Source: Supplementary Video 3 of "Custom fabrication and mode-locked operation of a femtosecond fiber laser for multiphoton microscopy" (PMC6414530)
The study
The authors build a low-cost ytterbium-doped fiber laser (centred at about 1060–1070 nm), couple it to a commercial laser scanning microscope, and image samples with the laser running in different modes: mode-locked, partially mode-locked and non-mode-locked.

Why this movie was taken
It is the non-mode-locked member of a set of three movies, one per laser mode. Here the laser was set to unstable Q-switching, in which the light waves in the cavity are not phase-locked. The specimen is a brine shrimp with no added stain; which part of the animal is in view is not stated. Green shows multiphoton-excited autofluorescence, the specimen's own fluorescence. Average power at the sample was 56 mW. Single panel, 512 × 512 pixels, scanned at about 3.8 µs per pixel, 1 frame per second for 60 s; the original playback is sped up 5 times. No clock is printed. Scale bar 50 µm.

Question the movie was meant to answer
What do the image and the specimen look like under this laser mode, and does either change during one minute of repeated scanning?

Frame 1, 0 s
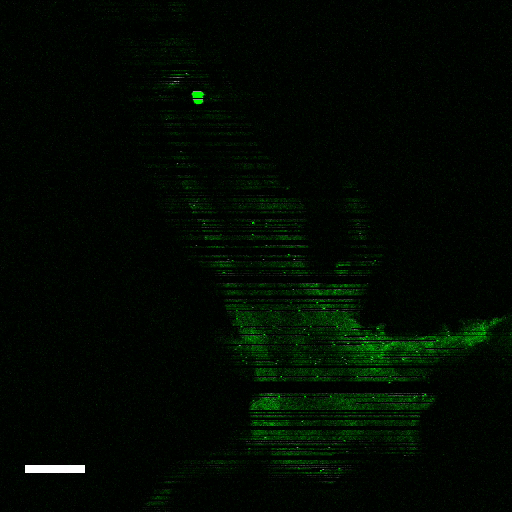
The specimen is an unstained brine shrimp, a small crustacean whose thin chitin-protein cuticle covers epidermis, muscle and gut. In a living animal, muscles pulling on the cuticle beat the limbs for swimming and feeding. The broad body region here carries a tapering side projection, probably an appendage, and narrows into a dimmer extension; the part of the animal and its stage remain uncertain.

Autofluorescence comes from the animal's own molecules. At about 1060 nm, two-photon excitation favours pigments, cuticle proteins or gut contents over NADH, which normally needs shorter wavelengths, but this image cannot separate them. The signal is strongest in the broad region and projection, through differences in fluorophore content, depth or focus. One compact body about 10 µm across saturates the detector. In the companion movies of this same field, taken in the two gentler laser modes, that spot is ordinary dim tissue, so it is probably a first burn, lit within one scan, rather than natural pigment or an ingested particle.

Tissue runs on across the dark bands, which are scan lines lost when the unstable Q-switched laser drops out, not gaps or segment boundaries. The minute of scanning tests whether 56 mW in this mode bleaches, heats or damages the animal. At the start its outline is coherent, with no obvious rupture; one frame cannot show whether it is alive or moving.

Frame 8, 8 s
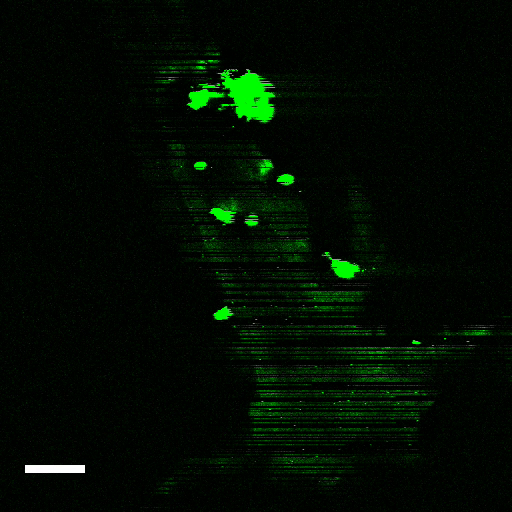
The tissue is being damaged at scattered points, most likely burned by the laser. Saturated spots about 10 µm across appear one after another in the narrower extension, along its margin and at the fork with the thin side branch. They stay put and enlarge, slowly until about 6 s. Within the next second the one near the far end swells into a lesion roughly 40 µm across, while new spots open nearby.

Q-switched bursts probably deposit heat in absorbing pigment or cuticle faster than it can spread. Proteins would then denature and char into bright, more absorbing products, so damage feeds itself; vapour bubbles or plasma emission could add signal. Cells do not make new fluorophore this fast.

Some tissue brightens before it burns. In mid-extension and at the far end, compact patches glow several times brighter within 2 to 5 s without saturating, and the mid-extension patch has a saturated burn in it by 8 s. Rising autofluorescence is a known marker of multiphoton photodamage in other tissues (PMC4208781).

The body outline holds without limb beating, so the animal is immobilised or dead. Dimmer tissue between lesions mostly reflects laser dropout, so bleaching is unproven.

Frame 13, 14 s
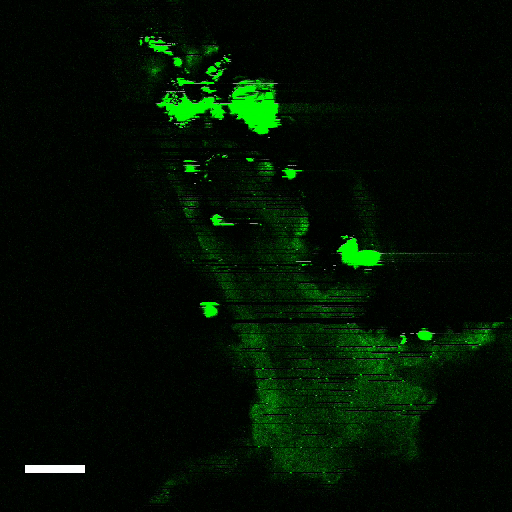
The burn damage is spreading outward while some lesions break up, as if heated material is being boiled, thrown off or pushed aside. In the narrow extension the largest lesion stays near 40 µm, but its smaller neighbour breaks into fragments, grows to about 50 µm and meets it, and new foci open farther along from 9 s. At the fork, the lesion stretches to about 60 µm by 11 s, fragments, then is compact again at 14 s, about 20 µm from its starting place. The margin spot also shifts outward by about 10 µm, so "stay put" no longer fits every site; moving vapour bubbles, ejected debris or a shifting hot edge could explain this.

In mid-extension one of the paired spots fades, and a dark patch persists there while surrounding tissue reappears, suggesting local ablation, bleaching or a bubble. Tiny specks partly ring another dark area nearby, perhaps a cavity rim. The broad body recovers its glow as dropout eases, arguing against widespread bleaching.

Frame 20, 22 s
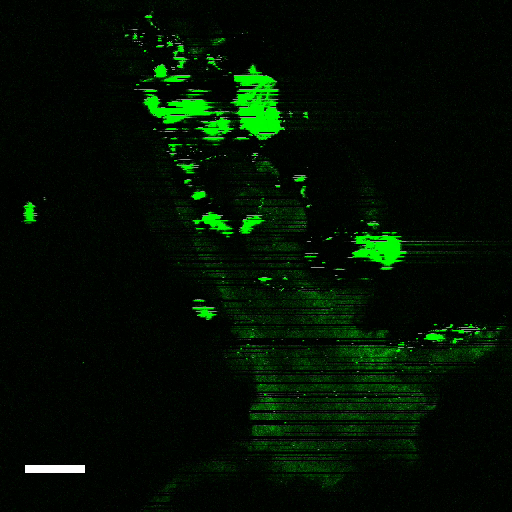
The burns are now spreading mainly by lighting new sites along tissue edges, rather than by enlarging old lesions. The largest lesion changes little, while from 19 s foci multiply along the side projection's margin, and from 20 s a chain runs down one flank of the extension. Cuticle or pigment there probably absorbs strongly, and hot char or bubbles may seed neighbouring burns.

In mid-extension, the faded spot of the earlier pair reignites at 21 s, so that site was not simply ablated or bleached out, as I suggested. Beaded foci now partly surround a dim area about 60 µm across, perhaps a bubble edge or an internal tissue boundary. The fork lesion shifts farther outward, trailing fragments toward the body.

A separate focus beyond the visible body appears at 15 s and grows nearly in place to almost 20 µm long, probably in a dim limb, seta or trapped debris. The broad body keeps its glow, clearest at 19 s when dropout is least.

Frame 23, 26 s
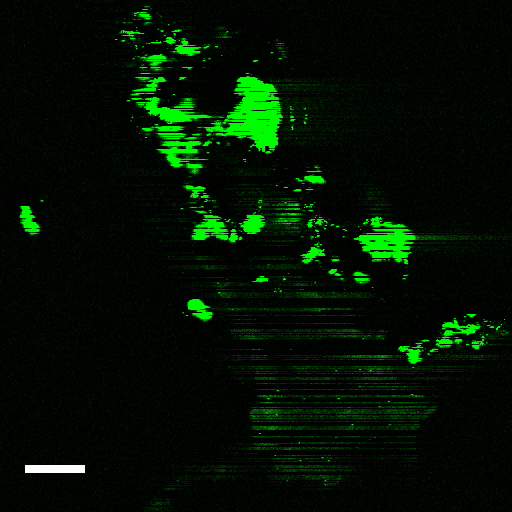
The burns are now enlarging and joining as well as seeding new sites, so the split I drew at 22 s no longer holds. In the extension, a bridge links the largest lesion to its neighbour from 25 s, and that neighbour spreads down the flank toward the body. The mid-extension pair thickens, with small foci filling the gap. Already charred material probably absorbs each pass and heats what it touches.

Along the opposite flank, an upper focus shifts outward by about 10 µm by 24 s, then new foci appear below it and at the fork. Tissue just inside brightens at 25 s without saturating, perhaps early thermal alteration, though scattered light from nearby burns could contribute. The isolated focus lengthens to about 25 µm.

The side projection is losing its own glow as its foci reach its base. By 26 s its diffuse signal is about a third of the starting level, while the broad body on the same scan lines is almost unchanged, so laser dropout is not the cause. The remaining glow is shifting toward the body's far end, so the appendage is probably being pushed or bent away as well as dimmed. The broad body glows evenly at 24 s; its later loss is mostly laser dropout.

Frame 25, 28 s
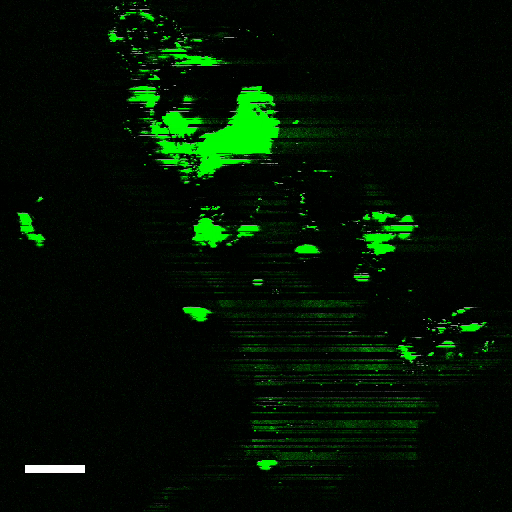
Neighbouring burns in the extension are now coalescing, and damage has reached the broad body. The narrow bridge beside the largest lesion thickens at each pass until, by 28 s, the lesions form one nearly continuous mass about 100 µm across. Probably each burn's hot, absorbing edge cooks the tissue left between them. Growth is not uniform: the largest lesion's outer edge retreats by about 8 µm and becomes pitted, the fork lesion breaks up at 28 s, and one of the mid-extension pair shrinks, consistent with material being ejected or bubbles moving. At the far tip, foci partly ring a dark centre. Beside them, a patch is now darker than the surrounding fluid, which suits a bubble better than tissue that has merely burned out.

At 27 s a burn about 15 µm long ignites near the broad body's far end and persists. It lies over 100 µm from the nearest large lesion, so local absorption explains it better than spreading heat.

Away from the burns, the part of the extension nearest the body loses more than half its glow between 24 and 28 s, although tissue just beyond it dims only slightly. Bleaching, displacement out of focus or shading by a bubble could each do this. The inner tissue that brightened at 25 s dims again without igniting, weakening my suggestion of early thermal alteration.

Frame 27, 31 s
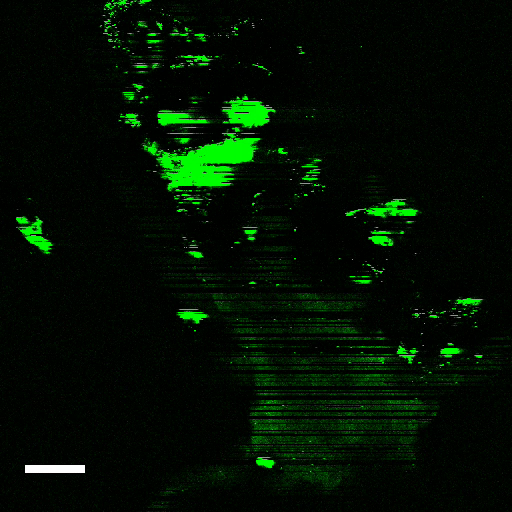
The fused lesion in the extension is redistributing: it narrows at a waist by 30 s and by 31 s lies in two masses, roughly 40 and 70 µm across, with only fragments between. Its outer edge has retreated and its leading edge has advanced about 12 µm toward the body. The coalescence I described at 28 s was therefore temporary, although laser dropout may exaggerate the gap.

Across mid-extension, compact burns shrink to specks or vanish while nearby tissue still glows, so dropout alone cannot explain their loss. Stable char should persist. Saturation that disappears this fast suggests transient emission from hot material or plasma, or ejection or displacement by bubbles. The speckled partial ring at the far tip widens, and a thin arc appears beyond the main lesion, both possibly bubble rims.

The side projection has been displaced. Its original place no longer glows by 31 s, and a fainter band of the same tissue lies about 20 to 25 µm closer to the body's far end. Foci from its two edges have separated across a dark space, so an expanding bubble probably pushed it aside. The isolated focus lengthens to about 40 µm. The broad body keeps its place and glow, and its burn barely changes, so these shifts are local rather than movement of the whole animal.

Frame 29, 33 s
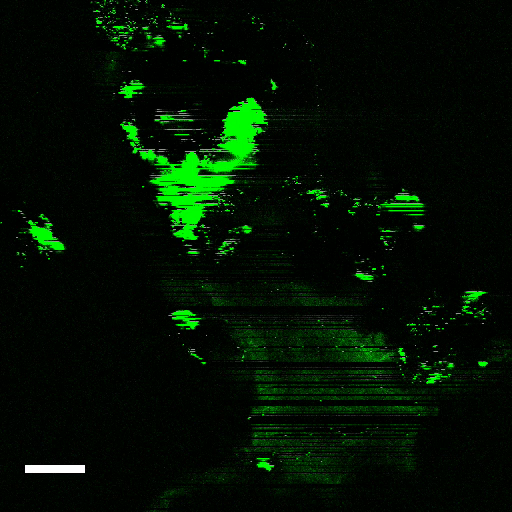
The burned tissue is regrouping around a hollow while its front pushes toward the body. In the extension, the two masses rejoin by 33 s through a neck along one flank, and foci link up along the other, leaving a V-shaped rim around a dark centre about 70 µm wide. The compact burn inside fades to streaks, so the separation at 31 s was temporary. A vapour bubble pushing hot, absorbing material to its edge would explain this; a burned-out cavity would look similar.

The leading edge advances about 40 µm, mostly in the first second. That suggests displaced material or newly ignited tissue rather than slow heat conduction alone.

Elsewhere, compact burns break up: the fork and side-projection lesions scatter into specks, some around dark patches, and the isolated focus sheds fragments as it shifts about 10 µm toward the body. By 33 s a thin arc appears beside the margin burn, perhaps another bubble rim.

The tissue margin where the extension joins the body is bulging. Its faint outer edge now lies about 30 µm farther out than at 24 s, and the margin burn has moved outward with it, so that burn is probably riding on displaced tissue. The broad body proper keeps its place and glow.

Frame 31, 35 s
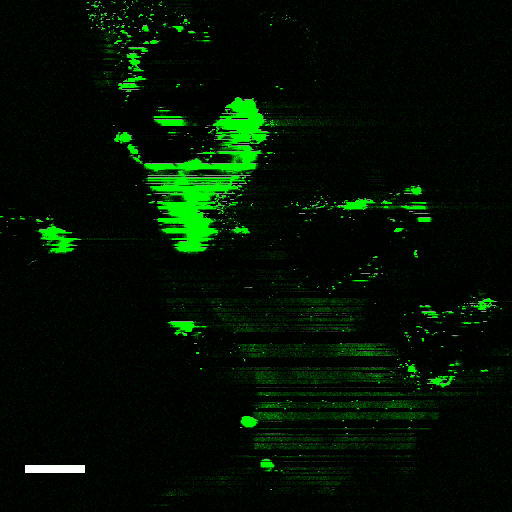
The damage now takes hold of the broad body's margin: a bare speck at 33 s becomes a compact burn about 14 µm across by 35 s, nearly 40 µm from the earlier one, which barely grows. Like that first burn, it ignites far from the large lesions, which favours locally absorbing cuticle or pigment over spreading heat.

In the extension, the lesion's leading lobe fills out and advances about 10 µm by 34 s, then stalls. The hollow behind it persists, but its inner burn re-forms, so the fading I noted at 33 s was temporary.

At the fork, burns break up and regroup around a dark area roughly 100 by 60 µm, and far-tip foci link along another hollow. Beside the far tip, and in the space the side projection has left, the field is darker than the surrounding fluid. Missing tissue alone would leave only fluid, so gas bubbles pushing hot debris outward fit better; in other tissues, long-lived bubbles are attributed to vaporisation around carbonised particles (PMC4208781). The arc beside the margin burn nearly disappears, so any bubble there was short-lived. Broad-body tissue between dropout bands still glows in place, but little glow remains in the extension outside the burns.

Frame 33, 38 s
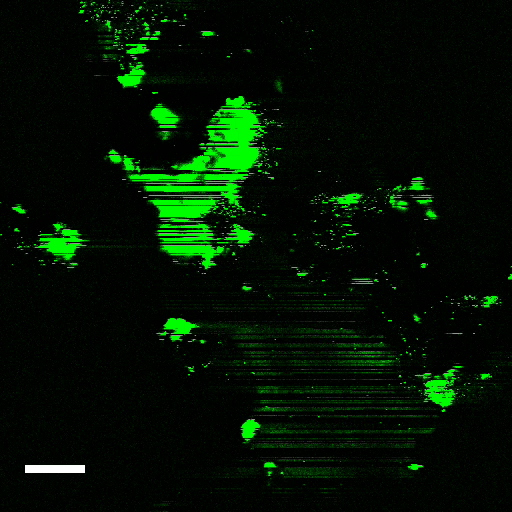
Burns now appear on both margins of the broad body: a speck on its opposite side at 37 s becomes a focus about 12 µm long by 38 s, more than 100 µm from the first body burns. The second body burn lengthens to nearly 20 µm while the first thins, so sites still evolve independently, probably wherever cuticle or pigment absorbs strongly.

In the extension, the lesion's leading lobe broadens and nearly meets a flanking burn that swells from a few specks, while a spur reaches about 15 µm farther toward the body. Behind it, the hollow's floor retreats slightly and its inner burn thickens, consistent with an expanding bubble or further burnout.

The dark area at the fork loses its clear rim, and specks scatter into it by 38 s. A collapsed bubble letting debris back in would fit better than a fixed, empty cavity. Mostly in the last second, one side-projection burn regrows to nearly 30 µm. The broad body's even glow at 37 s again argues against widespread bleaching.

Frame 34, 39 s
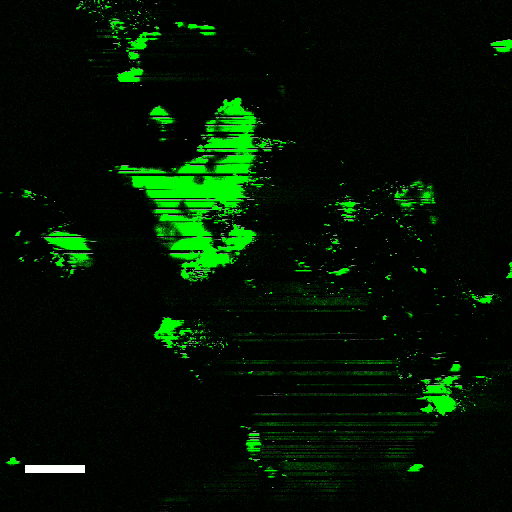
The main lesion has now fused with its flanking burn, and its front moves about 10 µm farther toward the body. The spur seen at 38 s has become part of a continuous leading edge, leaving a speckled gap between the two masses. Hot char probably overheats the tissue between them, or an expanding bubble pushes it together. The fused mass is not uniform: its outer flank drops below saturation, dark pits open inside it and its tip looks foamy, all consistent with boiling or ejection.

The margin burn shifts outward by about 10 µm while fragments spread into adjacent tissue, and the second body burn breaks up along the edge. The opposite body burn persists, so it was not a one-frame flash.

Two new foci, about 10 and 18 µm long, appear well outside the visible body. They could be ejected char, debris or dim appendages, so not every ignition need mark body cuticle or pigment.

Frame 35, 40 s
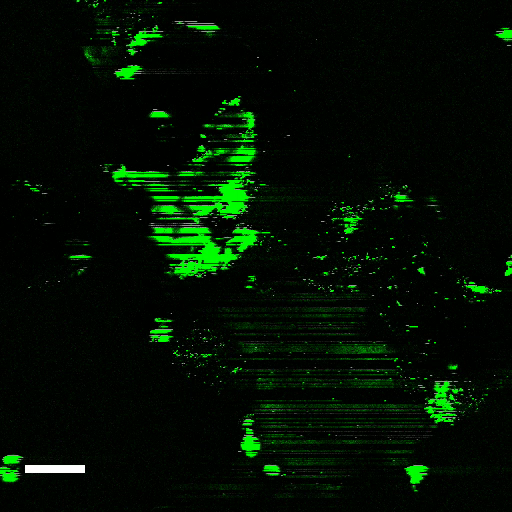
The body burns are now growing while the main lesion stalls, so heating remains a local, site-by-site process. On the broad body's margins, the opposite burn swells from about 12 to 18 µm across, the second gathers into a compact burn about 16 by 20 µm, and the first, nearly gone at 39 s, returns at about 14 µm. Their thinning and break-up was therefore temporary; probably the same absorbing material reheats on later passes.

In the extension, the fused lesion keeps its outline and its front holds. Its striped interior mostly reflects laser dropout, but the speckled gap behind the leading edge clears into a dark hollow, perhaps a bubble or burned-out tissue.

The isolated focus shrinks to a thin streak, while the margin burn dwindles and specks scatter about 40 µm into adjacent tissue, consistent with ejection or bubble-driven displacement, although dropout exaggerates both losses. Outside the body, one new focus becomes two and the other shifts about 10 µm, which suits loose debris better than fixed tissue.

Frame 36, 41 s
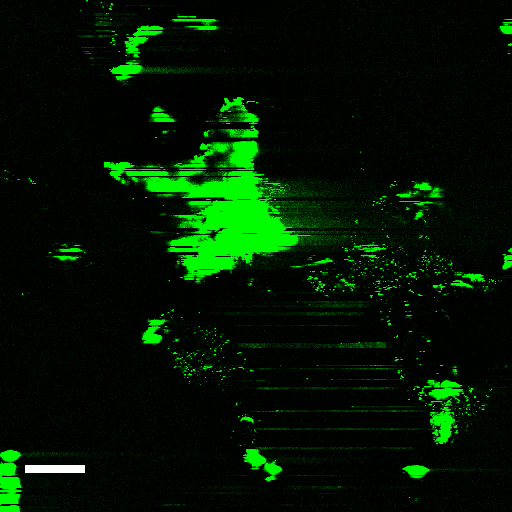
The main lesion surges again, so the stall at 40 s was only a pause. Within one second its flank facing the fork bulges outward by about 35 µm and saturated material fills the dark hollow behind the leading edge. The front itself gains only about 5 µm toward the body, and the opposite flank recedes by about 20 µm. Gain on one side and loss on the other suggest that hot, absorbing debris shifted, perhaps as a vapour bubble collapsed, though fresh ignition on the growing flank probably adds to it. A fixed, burned-out cavity would not refill this fast.

The two neighbouring body burns now almost touch because the second shifts about 10 µm along the margin toward the first. At the far tip, foci join into an arc, and outside the body the edge foci become a column about 50 µm long, consistent with loose or newly ignited debris.

The haze beside the lesion trails along the scan lines, as it does from other burns, so it is probably detector recovery or lingering emission. It differs from the compact glow I described at 8 s, which formed patches in the tissue rather than tails and still points to altered tissue.

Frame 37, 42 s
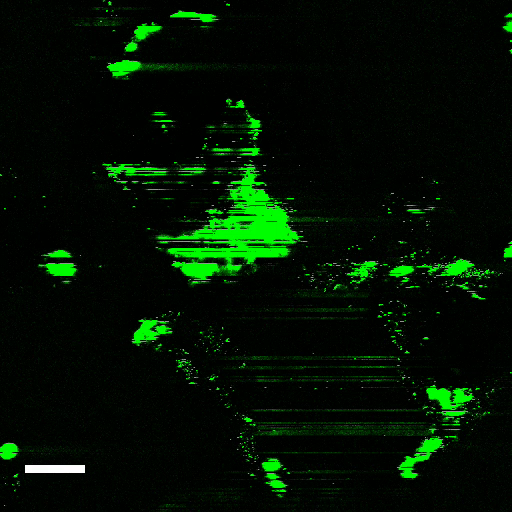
The main lesion loses its outer half but keeps the ground it won on the fork side at 41 s, while burns along the body margin link up. In the extension, the lesion's outer part breaks into streaks and a dark gap reopens between its side arm and its core. The core stays saturated and the front holds. Laser dropout adds to the striping, but the wide gap suggests that hot debris was thrown off or pushed aside again. Around it, a zone roughly 200 µm across is now darker than the surrounding fluid, as a large gas bubble would be.

On the broad body, the opposite burn becomes a chain more than 40 µm long, running up the margin toward the burns at the side projection's base. The paired burns across from it shift along their edge, and the speck cloud beside the margin burn gives way to a line of specks along that margin. Absorbing cuticle probably guides these burns, although debris could also collect there.

Specks between the fork and the side projection gather into three foci, and the isolated streak re-forms as a burn about 25 µm across. Outside the body, the 50 µm column shrinks to one round spot, further favouring transient emission or loose debris. The body's interior still glows where scanned.

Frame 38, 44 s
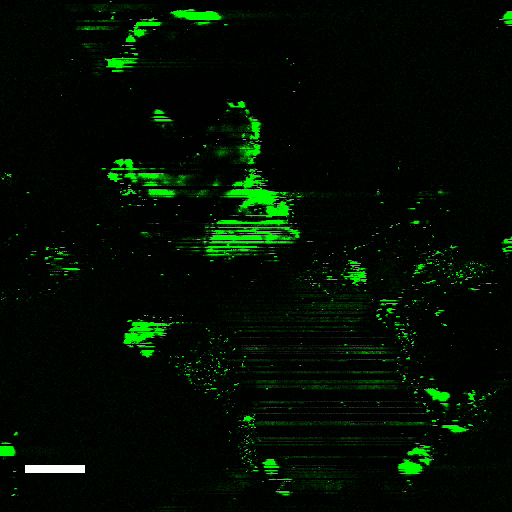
The main lesion now loses its leading lobe and hollows out, so its front, which held at 42 s, falls back by about 15 µm and its outer flank by about 30 µm. A burn near the fork crossed by the same scan lines stays bright, so laser dropout cannot explain the whole loss. A dark pit about 20 µm wide opens in the core, consistent with a vapour bubble pushing hot debris aside or ejecting it. Between the core and side arm, patchy glow below saturation appears, possibly altered tissue or residue, though lingering emission could contribute.

Elsewhere, burns mostly disperse: the isolated one breaks into streaks, and two of the three foci between fork and side projection become speck clouds beneath a faint dotted arc, perhaps a bubble rim. The opposite body chain splits, with specks partly enclosing a dark area. The margin burn instead grows to nearly 40 µm, while neighbouring specks spread into a cloud rather than keeping to the body margin, which favours mobile debris there. The body's interior still glows in place.

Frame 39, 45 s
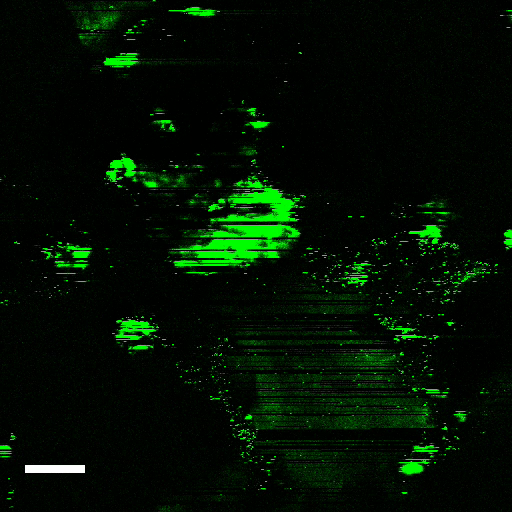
The main lesion rebuilds its leading lobe within a second, so the loss at 44 s was another temporary swing. Its front moves about 10 µm back toward the body, with the lobe also reaching about 25 µm farther sideways. The core's pit now appears as a dark slit, while the arm along the lesion's flank breaks down to a small focus and specks. A bubble shrinking and letting hot debris return would fit, although reignition during a spell of steadier laser output could also contribute.

The side arm's tip tightens into a nearly closed ring about 25 µm across, probably absorbing debris around a bubble or burned-out centre. The patchy glow beside it stays roughly in place, favouring altered tissue or residue over lingering emission.

The far-tip arc fades to specks, one neighbouring body burn disperses, and a burn between the fork and the side projection re-forms within a spreading speck cloud. The broad body's interior glows evenly again as dropout eases, at roughly 80% of its early brightness, so its fluorophores have largely survived.

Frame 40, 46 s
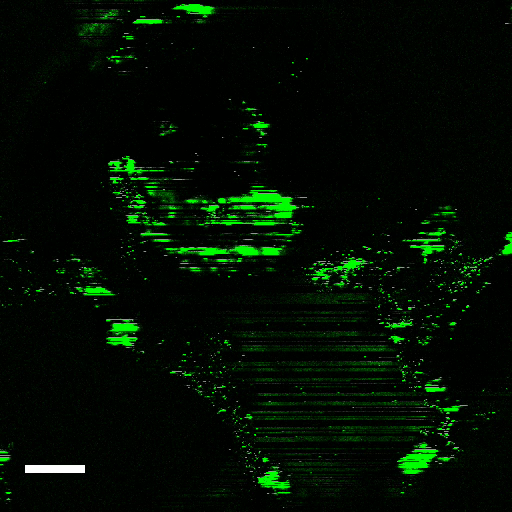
The main lesion hollows out again and spreads sideways to the side arm. Its core gives way to a dark band while the leading edge roughly holds. Laser dropout has returned and stripes the lesion, but the flank stays saturated on some of the scan lines where the core is dark, so part of the loss is real. The ring at the arm's tip breaks open, and foci and specks extend almost 50 µm down the flank, reconnecting with the lesion as a rim like that at 33 s.

The lesion now lies inside a much larger round zone, nearly 300 µm across, that is darker than the surrounding fluid and bordered by a faint curved rim. It covers most of the extension. A gas bubble of that size, pushing hot debris and tissue outward, is the best explanation; fresh ignition may add to the rim of burns.

The patchy glow shifts roughly 10 µm toward the body, weakening my 45 s case for fixed altered tissue. Burns also regroup on both body margins: scattered specks gather into a focus about 25 µm long, and the opposite burn thickens to nearly 30 µm. Absorbing material there probably reheats. The body's glow persists between dropout bands, in place.

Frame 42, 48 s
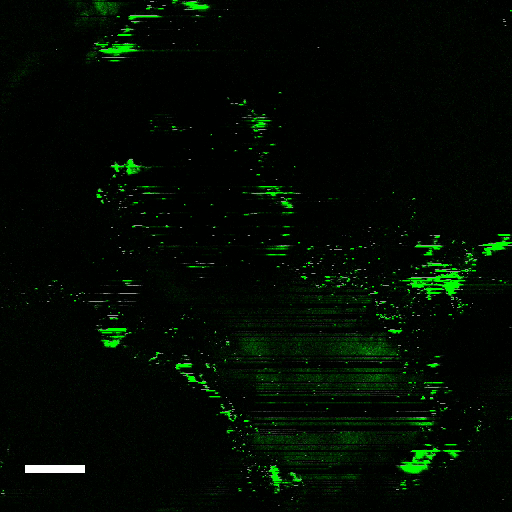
The main lesion in the extension largely burns out or empties within two seconds. Its broad saturated mass falls to separate streaks by 47 s and to thin lines and specks around a dark interior by 48 s. Dropout still stripes these scan lines, but burns between the fork and side projection stay saturated on some of them, so part of the loss is probably real. Ejected debris, an enlarging bubble or exhausted absorber would each fit; earlier rebounds mean this need not be permanent. Only the side arm's tip remains compact.

Damage intensifies elsewhere instead. By 48 s the foci between fork and side projection merge into a ragged burn about 45 µm across, while specks along one body margin gather into a chain roughly 65 µm long, again suggesting absorbing cuticle or debris held there. The fork burn disperses. Both far body burns weaken at 47 s and then partly re-form, so their regrowth at 46 s was fluctuation rather than steady growth.

The body's interior glows almost continuously at 47 s, again showing that much of its fluorophore survives. In the same scan the side projection's original place is at background and the extension gives little glow outside its burns, so their loss is not dropout; displacement, shading and bleaching remain possible.

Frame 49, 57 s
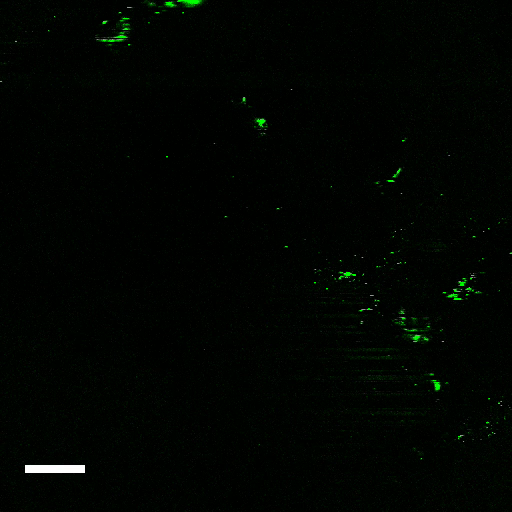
The animal's glow and its burns fade together in the last few seconds, after another surge of damage. By 50 s the main lesion reignites as a ragged rim about 155 µm wide, so the burnout I described at 48 s was temporary. The margin burn, now far outside its starting place, regrows to about 60 µm, then opens into a speckled ring and scatters by 54 s. Material from the burn between fork and side projection shifts toward the body or ignites there. A thin dotted arc lies where the large dark zone ends, so it is probably that bubble's rim.

The body's interior still glows at 52 s, dims by 54 s and is nearly dark at 57 s. The loss is uneven: glow and burns go first on the margin-burn side, where at 57 s almost nothing is left, while the opposite side of the body keeps more than a tenth of its early glow. Patches at the far tip and along the side-projection flank also survive longest. Weaker laser output would dim everything alike, and sudden bleaching would not sweep across tissue and burns together. A bubble or other shade spreading over the body fits better, so this does not show the tissue destroyed or damage healed.

